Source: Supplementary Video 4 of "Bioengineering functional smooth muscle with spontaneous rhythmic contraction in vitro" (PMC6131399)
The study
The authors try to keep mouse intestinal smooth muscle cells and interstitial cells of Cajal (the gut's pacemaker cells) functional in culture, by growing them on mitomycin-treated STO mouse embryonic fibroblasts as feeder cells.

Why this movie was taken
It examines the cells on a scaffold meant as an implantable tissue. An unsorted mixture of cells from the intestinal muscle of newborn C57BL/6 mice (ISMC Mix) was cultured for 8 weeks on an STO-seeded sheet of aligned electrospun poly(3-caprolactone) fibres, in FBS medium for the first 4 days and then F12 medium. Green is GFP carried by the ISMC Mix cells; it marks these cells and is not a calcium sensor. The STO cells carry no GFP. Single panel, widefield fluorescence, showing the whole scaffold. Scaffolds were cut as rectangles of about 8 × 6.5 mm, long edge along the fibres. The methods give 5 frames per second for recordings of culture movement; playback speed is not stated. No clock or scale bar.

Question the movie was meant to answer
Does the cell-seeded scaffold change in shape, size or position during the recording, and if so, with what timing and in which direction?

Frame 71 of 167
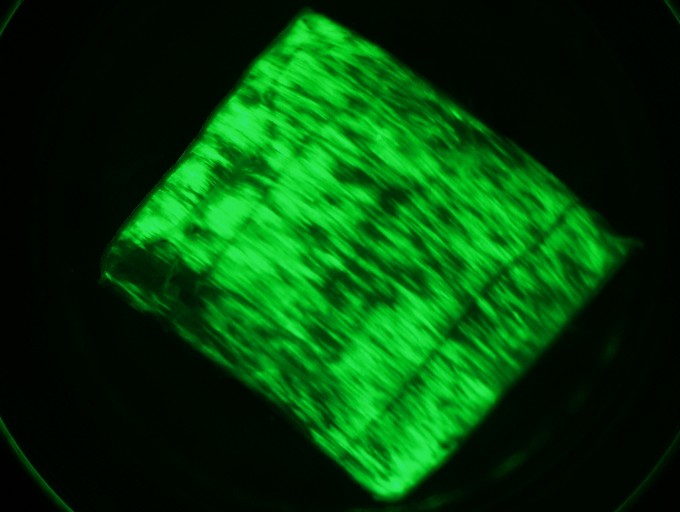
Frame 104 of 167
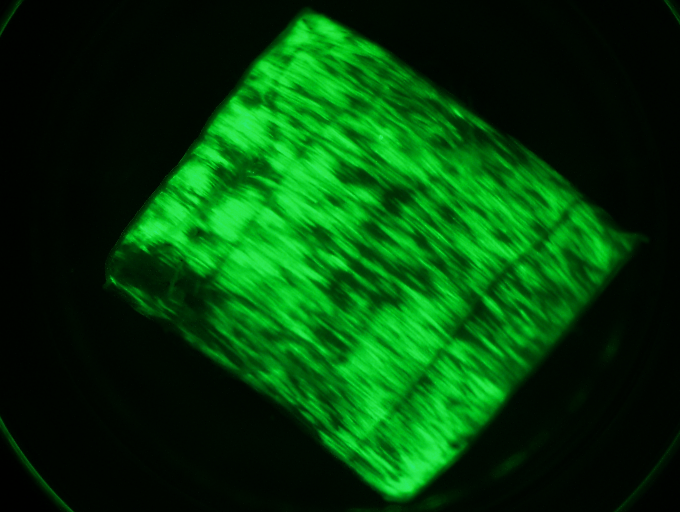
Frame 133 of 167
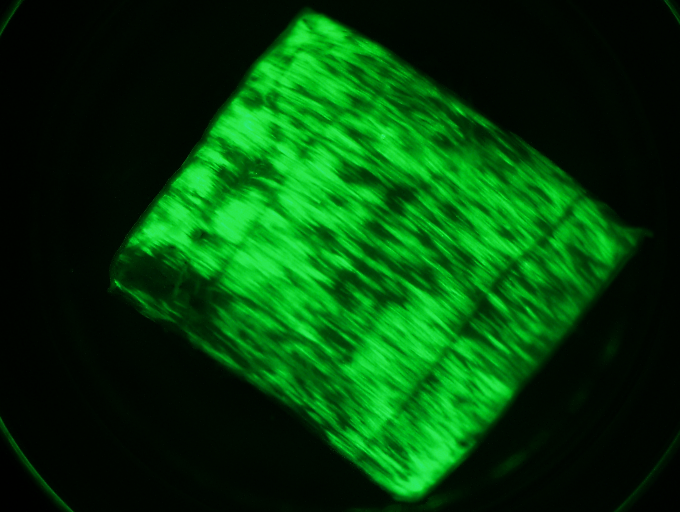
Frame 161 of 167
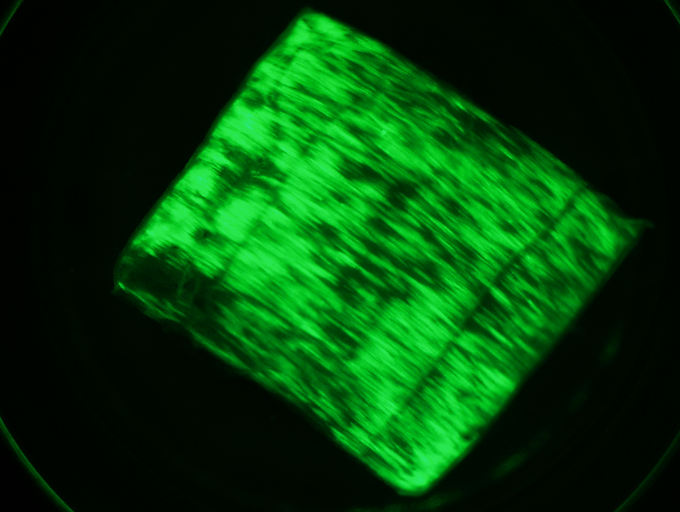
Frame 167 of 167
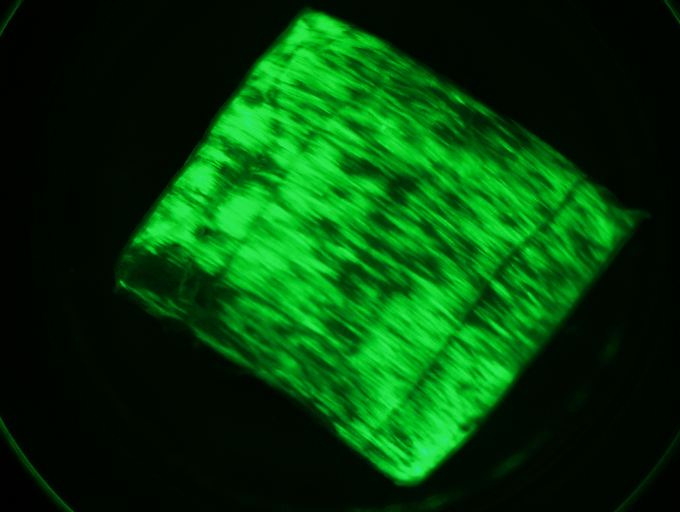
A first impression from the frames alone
Stroke shrinks on one side while the beat interval holds. Seen: the kymograph at the moving end shows clearly smaller excursions late than in the first four or five beats, with no missed beat. Tracking in the notes places nearly all the loss on one long side (about 6% to 2%) while the other stays near 5%. Inference: the rhythm generator and the mechanical output can change separately, so one region of muscle may be dropping out, or that edge may be newly gripped, tilted or unloaded as the sheet turns. Uniform fatigue or rundown fits poorly.

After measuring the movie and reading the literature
Beating gut-muscle sheet weakens more along one edge
In one filmed sheet of lab-grown gut muscle, the beat interval stayed steady over 11 beats while the visible stroke faded, about twice as much along one long edge as along the other; the sheet is probably arching out of the picture plane, so the fading cannot be read as muscle getting weaker.

The question was whether one long edge of this beating gut-muscle sheet loses stroke while the rhythm holds. In this single sheet it does, but less starkly than first described, and the stroke may not be what it seems. What could not be tested comes first: the movie has no side view and no calcium or force signal, and no other movie of the paper shows a scaffold (0 of 3).

Seen: 11 of 11 contractions, at 14.9 +/- 0.5 frames, with no drift in interval. Stroke grows in all nine strips over the first three beats, then falls in all nine. From beat 3 to beat 11 the edge from the pivot corner goes from 4.9% to 2.1%, the middle from 5.1% to 2.6% and the opposite edge from 5.7% to 4.2%. The loss is a slope across the width. A second matcher from another reference frame gives the same trend. In-plane rotation and out-of-phase cancellation do not explain it.

Also seen: in 10 of 10 strokes the shortening lies towards the two fibre ends, while a window at about 0.3-0.45 of the length changes by only -1.1 to +1.8%. In the same 10 strokes the middle blurs when contracted and the ends do not. The loss matches a 0.6-pixel blur in two frequency bands, and relaxed-to-relaxed and brightness controls are flat.

Inferred: a sheet shortening in its own plane should not blur where it barely shortens. An arching sheet should tilt and foreshorten at its flanks and move along the optical axis at its centre. A 100-150 um polymer mat bending under its cells is plausible. Foreshortening grows as about the square of tilt, so the pivot side's loss needs only about a third less tilt.

Why one edge loses more is open. A changed contact or tilt as the sheet turns would suffice; regional weakening is not excluded. I had read the focus data as independent support for a lopsided arch, but over all ten strokes defocus follows stroke on the opposite side too, and in the noise-robust band the relation is not significant on the pivot side. Slope-based rise estimates are also inconsistent there. A mild sheet-wide decline runs underneath, and the pivot side shifts from slightly lagging to slightly leading by under one frame, with no cause established.

The paper plots one pair of outlines and pooled relaxed-versus-contracted averages treated as planar, without beat-by-beat or side-by-side analysis. The nearest preparation is the PCL muscularis sheet of PMC5931477; bending read through projected length is established in cardiac films. What remains is a description of one sheet and a caution: its published 4.5% shortening may partly measure curvature.

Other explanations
1. Regional drop in muscle output, pacing intact (first reader). FOR: steady interval; loss at both ends of the pivot-side edge (7.4 to 3.8% and 6.5 to 3.5%). AGAINST: nothing decisive; activation and force were not recorded. About 25%.
2. Global rundown (cooling, light dose, handling). FOR: 9 of 9 strips lose stroke; beats 3-7 fall nearly evenly (about 20% pivot side, 14% opposite). For calcium recordings the authors limited room-temperature time to 5 min, so cooling is plausible. AGAINST: the rhythm does not slow, later loss is one-sided, and strokes rise first. Part of the story; about 15% as the whole.
3. Out-of-phase segments cancelling end-to-end stroke. REJECTED: vector and plain mean amplitudes agree late (2.08 vs 2.12% on the pivot side).
4. Tracking drift, in-plane rotation, saturation, repeated frames. REJECTED.
5. Change in tone. From beat 3 the pivot side's relaxed length falls 1.6% and its contracted length recovers 1.5%; the opposite side mainly loses relaxed length, by 1.3%. Not separable from incomplete flattening; about 10%.
6. Shift of leading side. The pivot side lags by 0.2-0.3 frame early and leads by 0.3-0.4 late (spread about 0.04-0.11). Under one frame in total; a changing arch could produce it. Cause untested.

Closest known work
NEAREST: PMC5931477 (opened, passages): intestinal muscularis cells on aligned PCL sheets move periodically. Same kind of preparation. Its readout is intensity and frequency; the passages read give no stroke map, bending or side-to-side loss. Its scaffold video was not seen.
PMC4725954 (opened, passages): cardiac muscular thin films, where contraction bends a film and its projected length is converted to curvature and stress. Same principle as our explanation; cardiac, paced and calibrated.
PMC4740389 (opened, passages): ICC oscillator model, which cites waxing and waning of contraction amplitude in small intestine and models reversals of wave direction. Same: amplitude varying with ongoing rhythm; differs: intact gut and model, no free sheet.
PMC13764304 and PMC6004416 (not opened, search abstracts only): projection error on warping films; speckle-tracked cardiac threads.
LEFT AS NEW: only the beat-by-beat, strip-by-strip description of this one sheet, and the caution that its published shortening may be partly projection.

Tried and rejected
Withdrawn after a fuller test: that defocus shrinks on the pivot side but not on the opposite side, and so independently proves a lopsided arch. Over all 10 strokes the opposite side's defocus also follows its stroke. Also narrowed: middle shortening is not below 1% everywhere (up to 1.8%).
Rejected: out-of-phase cancellation, in-plane rotation, tracking drift, saturation and repeats. Raw sharpness was confounded by texture compression, so it was redone in material coordinates with null, blur, gain and noise controls.
Not used: brightness rises at contraction, mostly at the ends (about 5-25%), fit bending and true shortening alike. Single-segment strain on the outermost pivot-side row is unusable. Videos 2-3 gave no comparable stroke.

